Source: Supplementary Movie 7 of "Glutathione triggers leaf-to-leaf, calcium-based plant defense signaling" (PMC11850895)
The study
The authors work with Arabidopsis plants and ask how damage to one leaf, or a small molecule put on its cut edge, affects calcium and defence genes in other, untouched leaves. The molecules they compare include glutathione and the amino acid glutamate (Glu).

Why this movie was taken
It is one of three close-up movies of leaf 6 (label L6), taken after glutathione, glutamate or mechanical wounding was applied to leaf 1. Here 100 mM glutamate was added to the wound of leaf 1. In the general method, leaf 1 is cut first and left for about 30 min before 5 µL of solution is put on the cut edge. Leaves 1 and 6 share direct vascular connections. The plant is a seedling carrying the calcium sensor GCaMP3 with no other mutation named (green, brighter when cytosolic calcium rises). Single view, epifluorescence stereomicroscope, one image every 2 s; the printed clock runs from 0 to 600 s. No scale bar is visible in the frames supplied.

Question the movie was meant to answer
Does calcium change in leaf 6 after glutamate is put on leaf 1, and if so, when, where and in what spatial pattern?

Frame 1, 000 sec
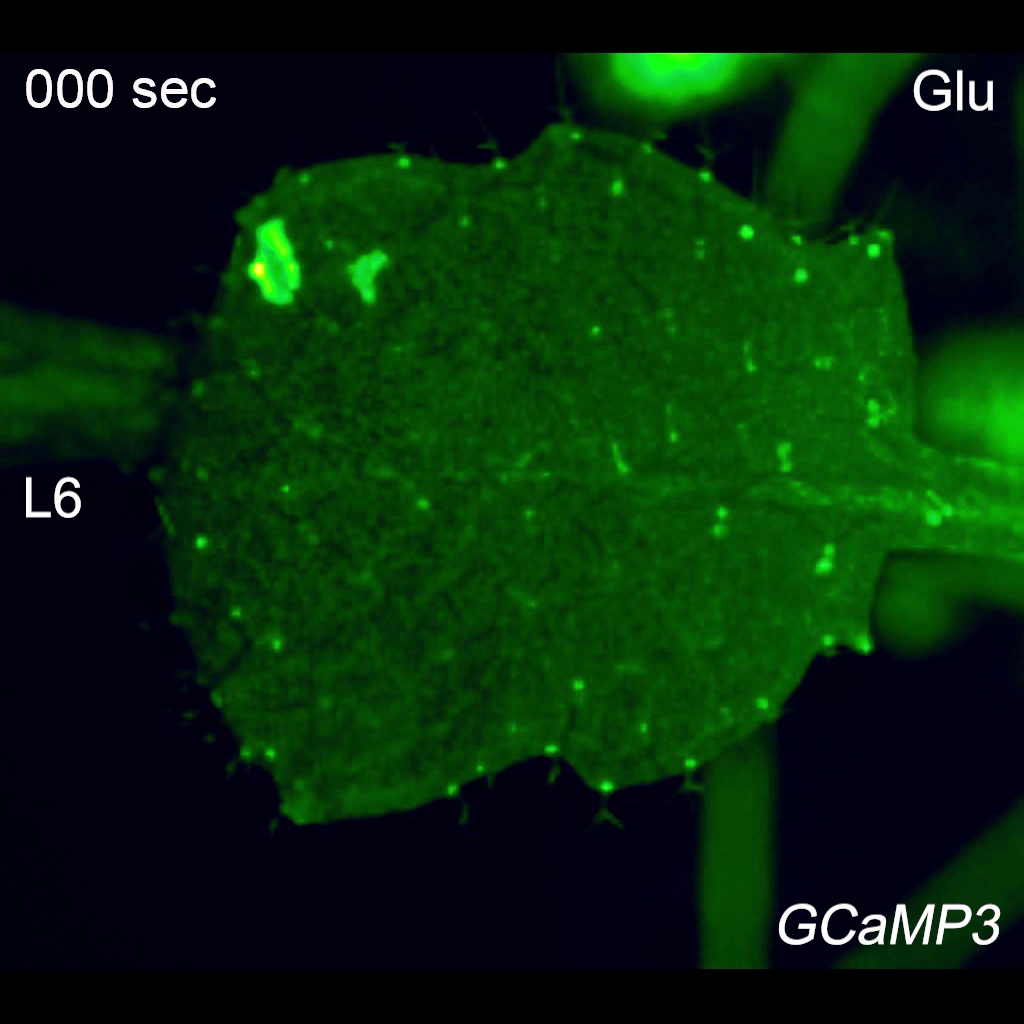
Leaf 6 is an undamaged leaf whose vascular bundles connect directly with those of leaf 1, where glutamate meets the cut edge outside this view. Its petiole leads into a midvein that feeds finer veins, with mesophyll between them and an epidermis bearing branched trichomes, some visible along the margin. Resting plant cells hold cytosolic calcium near 100 nM by pumping it into the wall, vacuole and ER, so opening channels raises it quickly. In other Arabidopsis work, wounding or glutamate opens glutamate receptor-like (GLR) channels, and calcium waves reach connected leaves through the vasculature within a minute or two. The test here is whether glutamate on leaf 1 evokes that in leaf 6, and whether the rise follows veins or spreads through the blade.

At clock zero the leaf appears at rest: GCaMP3 is dim and fairly even across the blade, and the midvein stands out only faintly near the petiole, with no vein network lit. Small bright points, many at the margin, probably mark trichome bases or single cells with higher calcium or more sensor. Two intense patches near the distal margin could be locally active or stressed cells, or non-calcium fluorescence; only their behaviour over time can tell. This one frame sets the baseline.

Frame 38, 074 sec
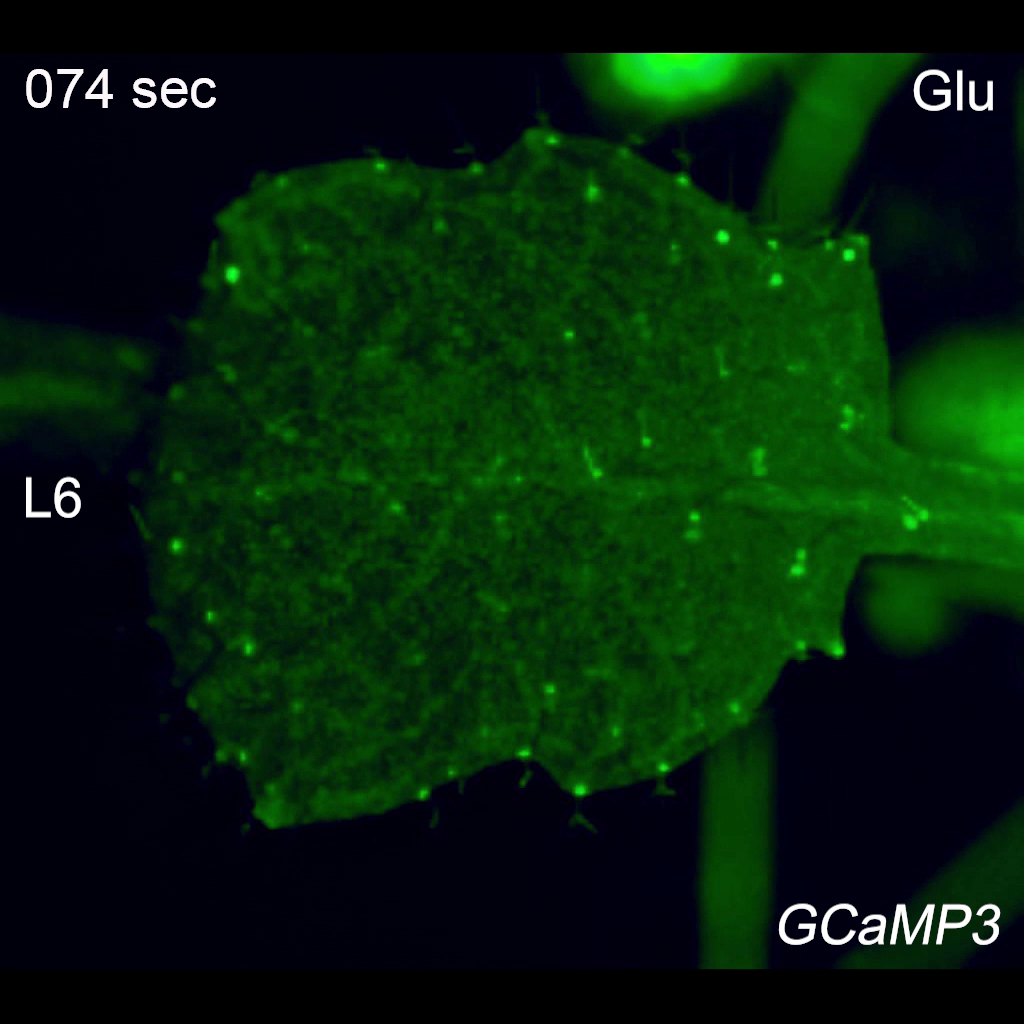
Leaf 6 has not yet visibly answered the glutamate on leaf 1: by 74 s neither the petiole, the midvein nor the finer veins have brightened, and no front crosses the blade. Any signal from leaf 1 is therefore still on its way or too weak for GCaMP3 to show here.

What does change is local recovery. The two patches near the distal margin fade, the smaller nearly gone by 24 s and the larger by about 50 s, so they were transient calcium elevations rather than fixed fluorescence. They were already lit at clock zero and nothing links them to the veins, so they are probably spontaneous or caused by handling. The larger patch empties from its centre and leaves a shrinking rim, as expected if the central cells fired first and their neighbours later. Calcium pumps and exchangers in the plasma membrane, ER and vacuole probably clear the ion. The point persisting at its edge is likely a stable feature such as a trichome base.

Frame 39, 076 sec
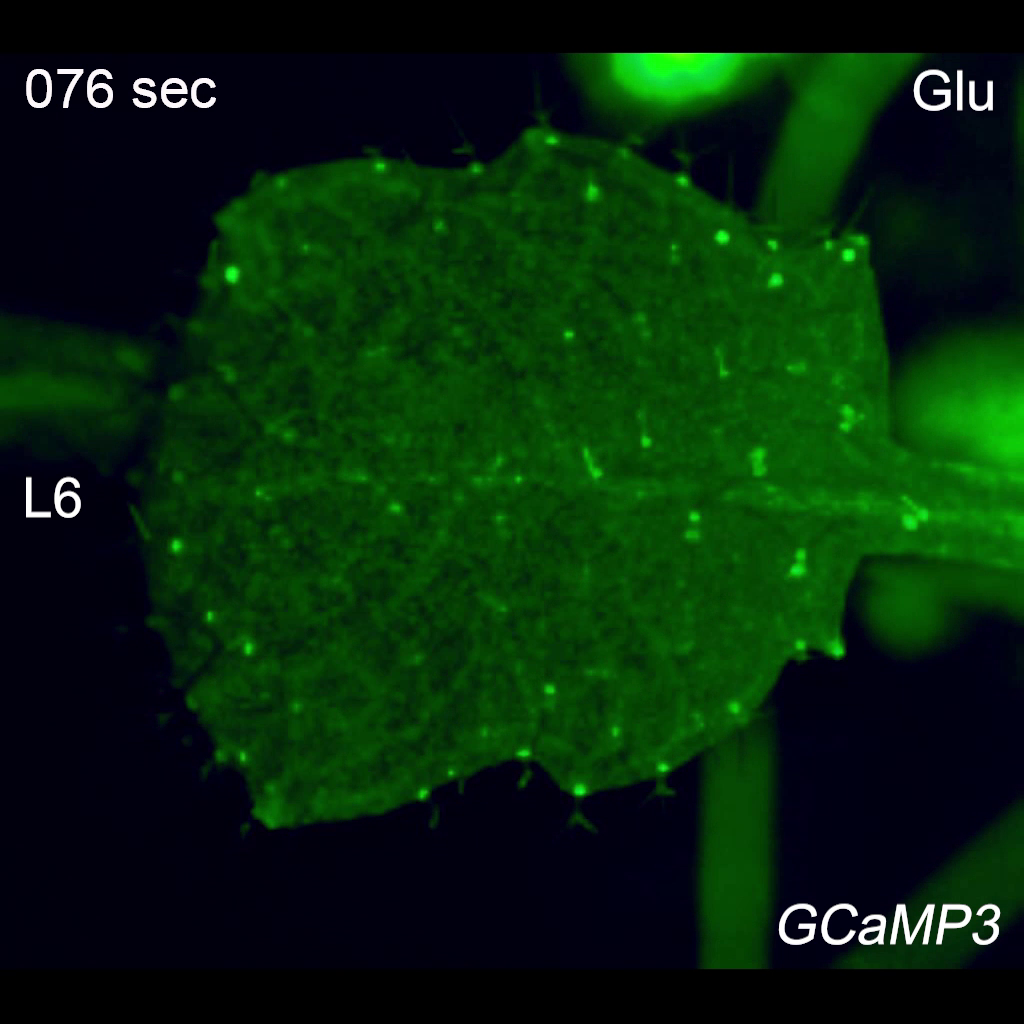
Leaf 6 still shows no clear calcium response two seconds later. The midvein and the strands in the petiole look marginally crisper, but the whole scene brightens by roughly a tenth at once: mesophyll far from the veins gains at least as much as the petiole, and unrelated stems and leaves nearby gain too. A step shared by every organ is a change in overall brightness, so it cannot be read as calcium entering the leaf. The bright points at trichomes and along the margin stay in place, and the distal patches that had recovered do not fire again.

The petiole and basal midvein are where a signal arriving from leaf 1 through the shared vasculature should first appear. An onset there would have to outpace the rest of the field, keep brightening and move toward the tip and into side veins. Until then, 76 s still belongs to the quiet period, with any signal from leaf 1 either not yet arrived or below what GCaMP3 reveals here.

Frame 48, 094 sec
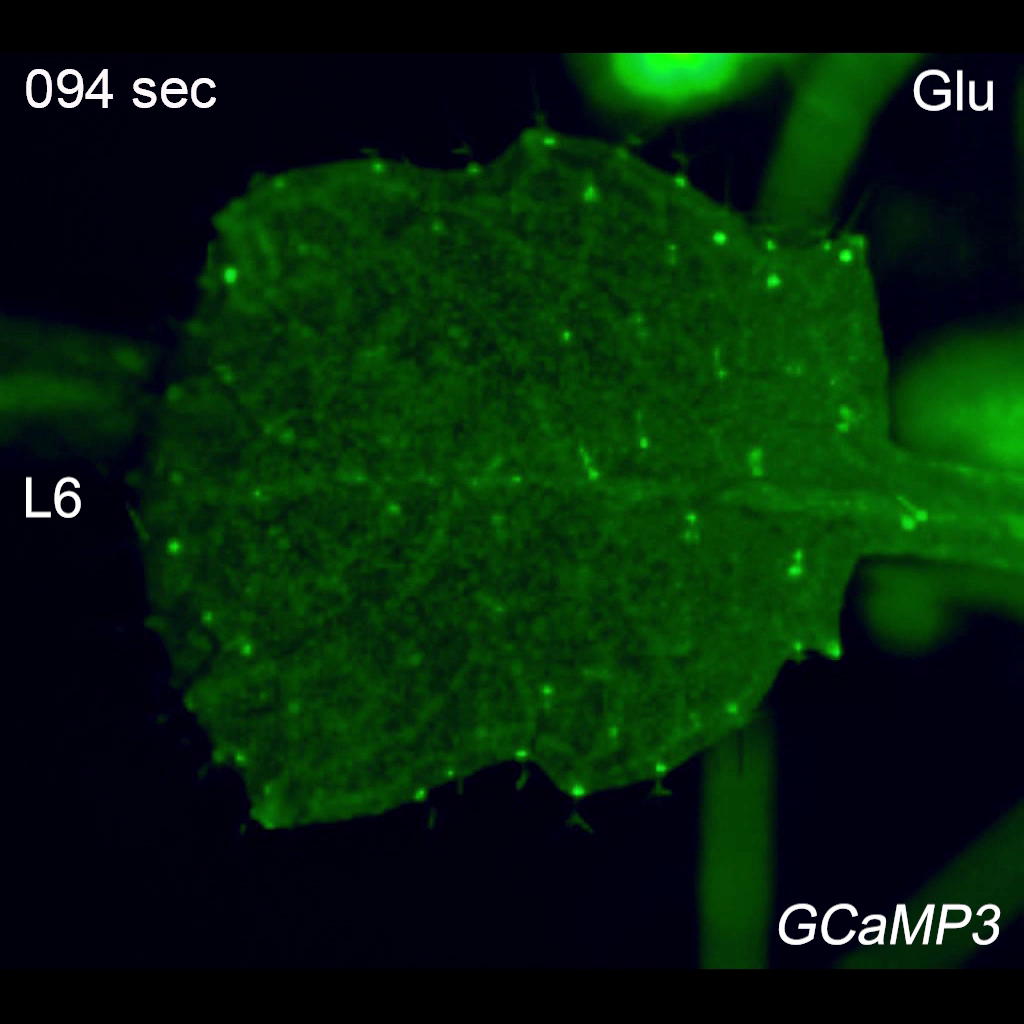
Leaf 6 remains at resting calcium through 94 s. The slight crispness of the midvein at 76 s did not build over the next 18 s, nor did it move toward the tip or into side veins, so it was flicker rather than an onset. GCaMP3 stays dim in the petiole strands, basal midvein and mesophyll, and the bright trichome-associated points hold steady. The distal patches also stay quiet, so those cells show no repeated firing.

In other Arabidopsis work, wound- or glutamate-triggered calcium signals travel along veins at up to about a millimetre per second, so direct vascular connection alone would allow an arrival by now. The silence could mean that glutamate was added after clock zero, that the signal is slow to start or weakens on the way from leaf 1, or that any rise here is too small or too deep in the vein to see. This movie cannot yet separate these.

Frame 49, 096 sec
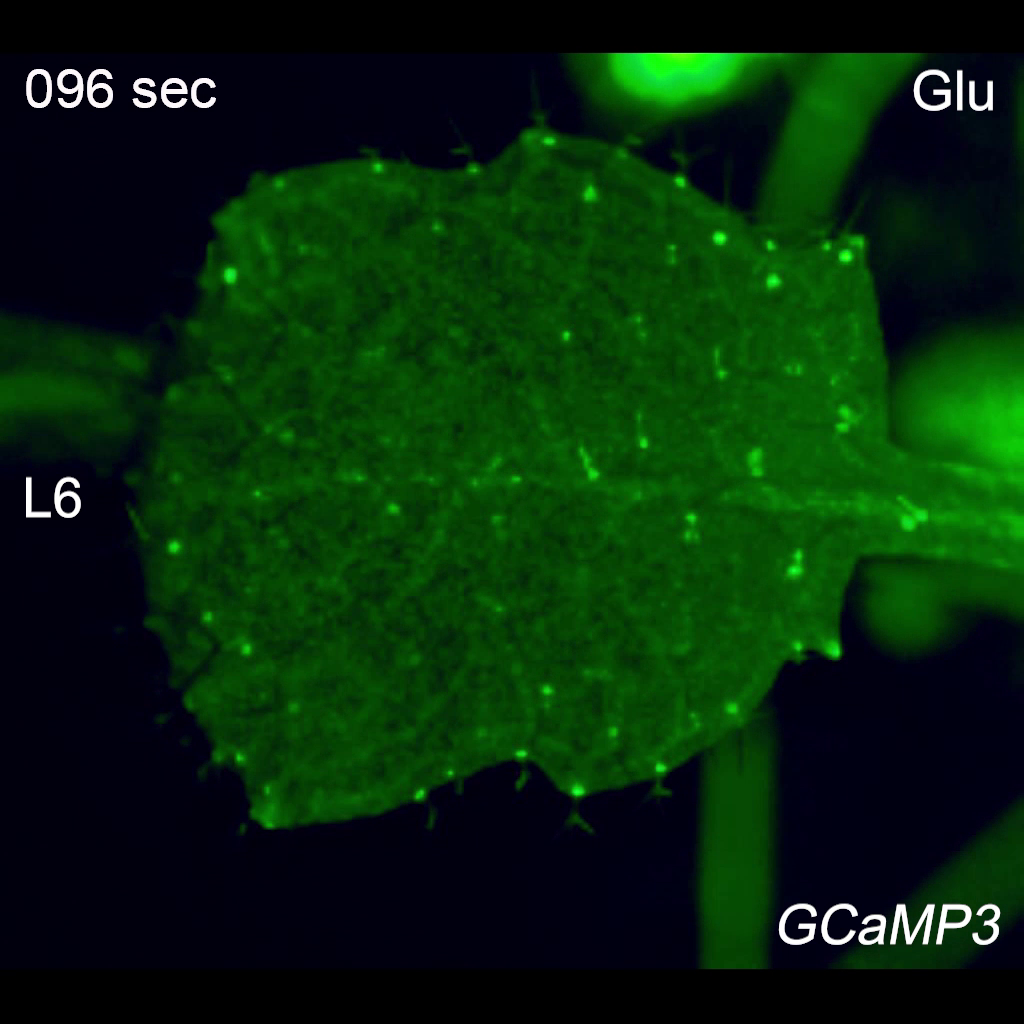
Leaf 6 is still at rest at 96 s. GCaMP3 looks brighter along the petiole strands and the basal midvein than two seconds earlier, which is where a signal from leaf 1 should enter, but the rise is not specific to those places. Mesophyll in the distal blade, unrelated stems and neighbouring leaves all brighten in the same two seconds by a similar or larger proportion, as they did at 76 s, so this is a change in overall brightness and not a calcium onset.

No front runs along the midvein, no side vein lights up, and the trichome-associated points stay steady. If vascular cells were opening channels such as GLRs, the petiole should gain on the tissue around it, and it does not. Any signal from leaf 1 has therefore not yet reached this leaf, or remains too weak or too deep in the bundle for GCaMP3 to show.

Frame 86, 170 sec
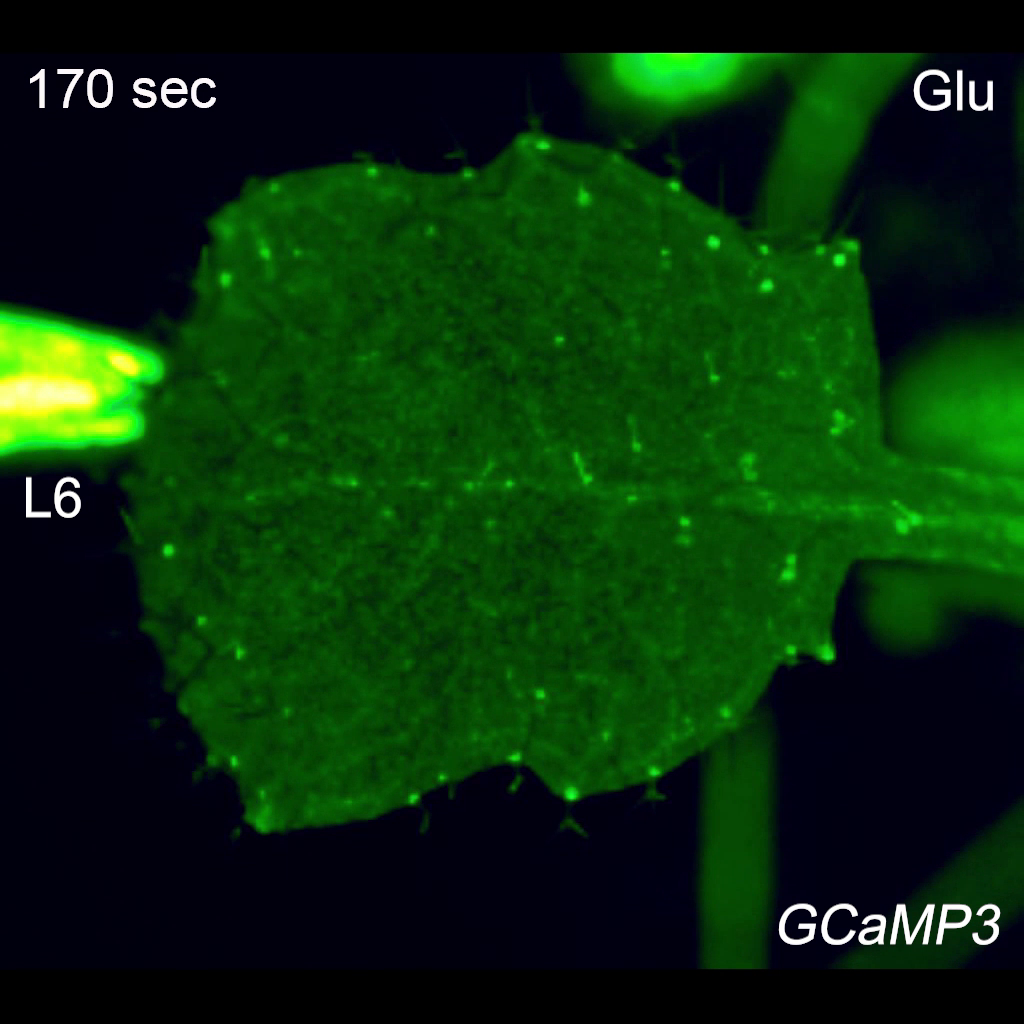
A neighbouring organ just beyond the tip of leaf 6 mounts a strong calcium response, while leaf 6 itself stays at rest. In that organ, probably another leaf or its petiole, GCaMP3 begins to rise in the central strand from about 110 s, first at the end farther from leaf 6, and the rise then runs along the strand toward leaf 6. A second strand follows from about 116 s, both are lit along their length by 132 s, a third joins by 148 s, and the tissue between them fills by 158 to 170 s. This sequence suggests calcium entry begins in or beside the vascular strands, then recruits flanking cells, perhaps through GLR channels. Glutamate reaching leaf 1 may have triggered it, but the frames do not identify the organ or show the signal's full route.

In leaf 6 no front runs along the petiole or midvein and the mesophyll stays dim. A short streak near the distal margin brightens to about 136 s and then weakens without spreading. It lies on the rim of the larger patch that faded earlier, so a few cells there probably had a small renewed calcium rise. The sensor can therefore report a large rise here; leaf 6 has simply not shown one yet.

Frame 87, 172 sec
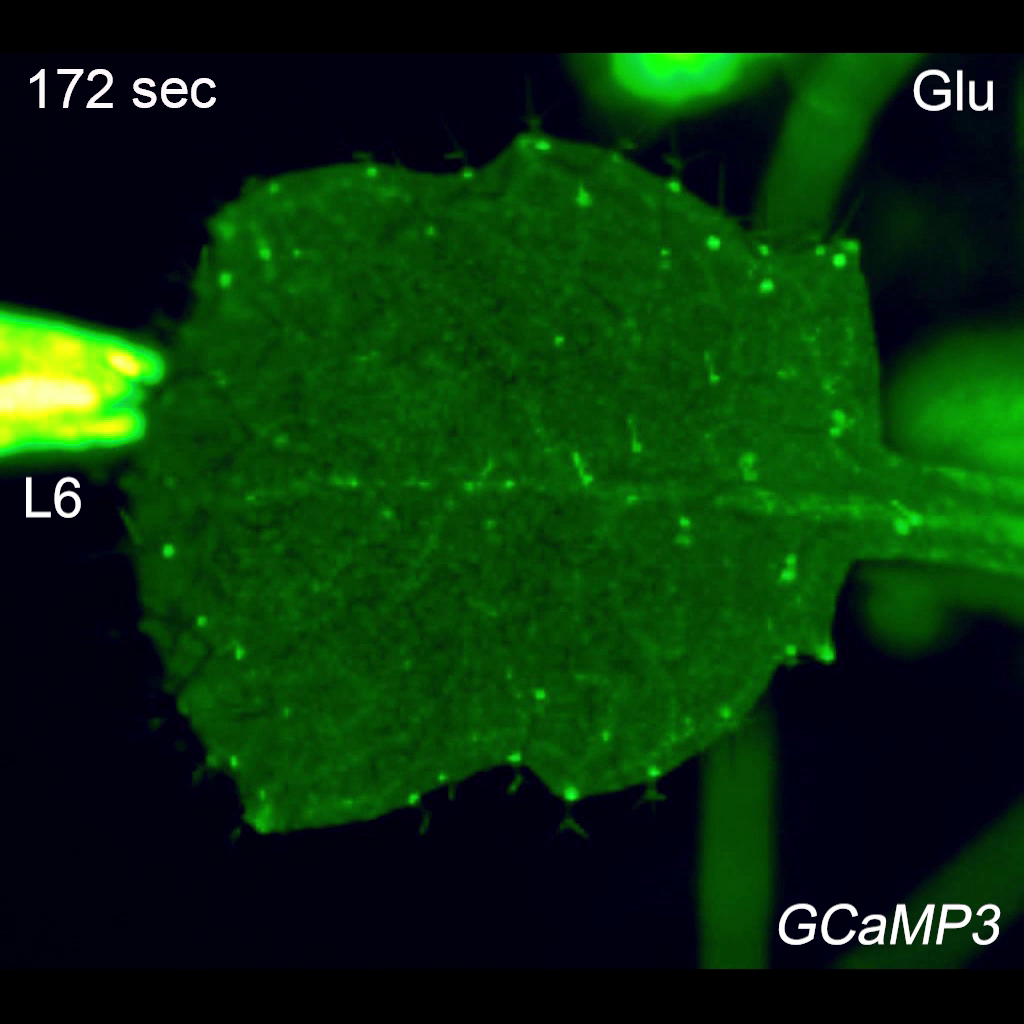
Leaf 6 stays near resting calcium over these two seconds. GCaMP3 looks a touch brighter in the petiole strands and along the petiole margin where it meets the blade, but the mesophyll, the neighbouring organ and the unrelated stems brighten by a similar small proportion, so this is a change in overall brightness. No front enters the midvein or side veins, the mesophyll stays dim and the trichome-associated points hold steady.

The neighbouring organ beyond the tip keeps its calcium high, with its central strand still the brightest. Its rise has slowed sharply after the steep climb of the past minute, so calcium entry there is probably only just matching or exceeding removal by pumps, and that response is near its plateau rather than recovering.

The contrast shows that nearby tissue can be strongly active while leaf 6 is quiet. Proximity alone has therefore not triggered leaf 6, as expected if these signals depend on vascular routes, though a later arrival remains possible.

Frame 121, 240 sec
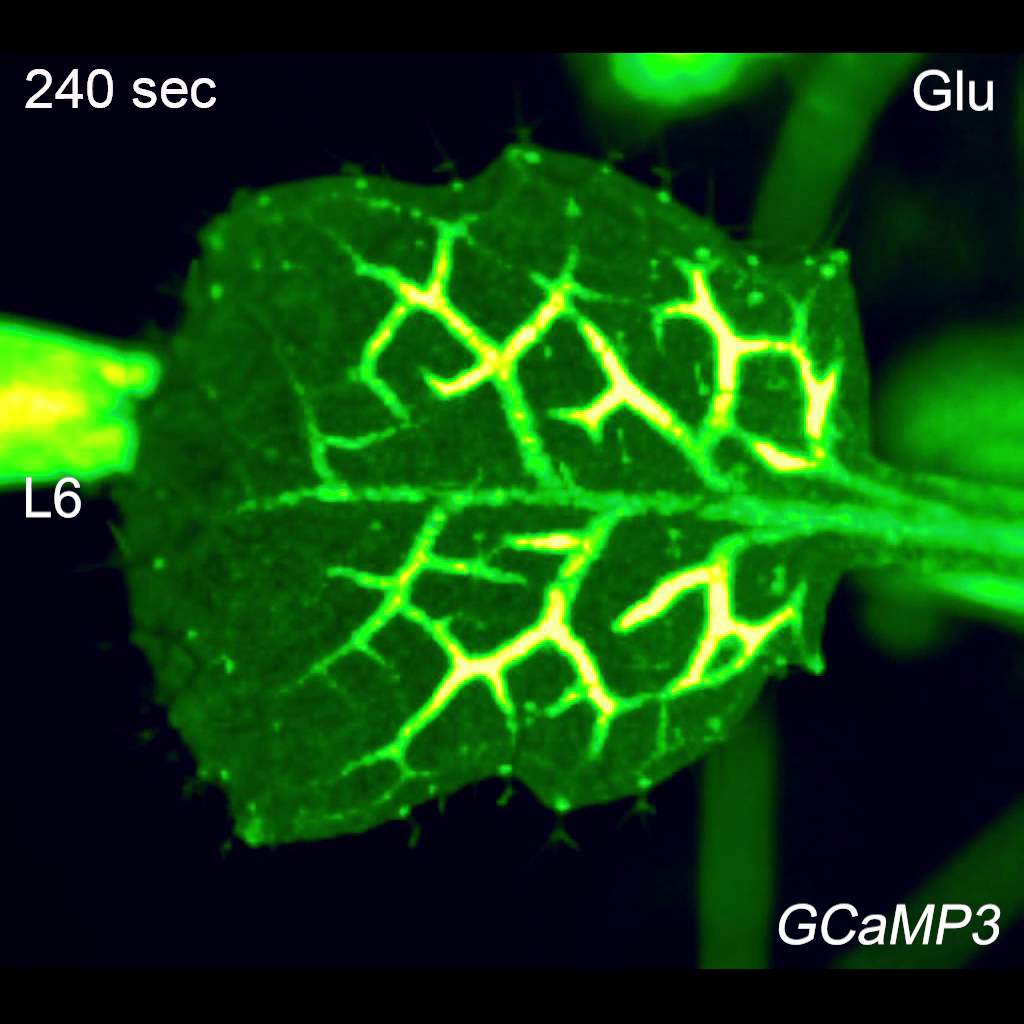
Leaf 6 now mounts a strong calcium response confined to its veins, and the stem side gives the first warning. From about 180 s the petiole's central strand climbs slowly, and from about 195 to 200 s a blurred strand along one flank of the petiole brightens from the stem end toward the blade; it may be the petiole's side or another petiole beneath it. The blade is still quiet at 218 s. GCaMP3 appears in side veins on both sides of its base by 224 to 228 s, in mid-blade side veins by 232 to 236 s, and by 240 s in about two thirds of the network, with the distal veins still mostly silent. This base-to-tip order within about 20 s is expected for a signal entering through the petiole.

The side veins clearly outshine the midvein and petiole strands, although those are rising too. Their cells may respond more strongly, or thicker tissue may hide deep midvein signal. Vascular cells and perhaps bundle-sheath neighbours are probably admitting calcium faster than pumps remove it. In other work, GLR3.3 in phloem and GLR3.6 in xylem-contact cells support such signals (PMC12411437); the channels here are untested.

The mesophyll between veins stays dim, so calcium has not visibly spread through the blade. Glutamate on leaf 1 is the likely trigger, but this movie alone cannot prove it.

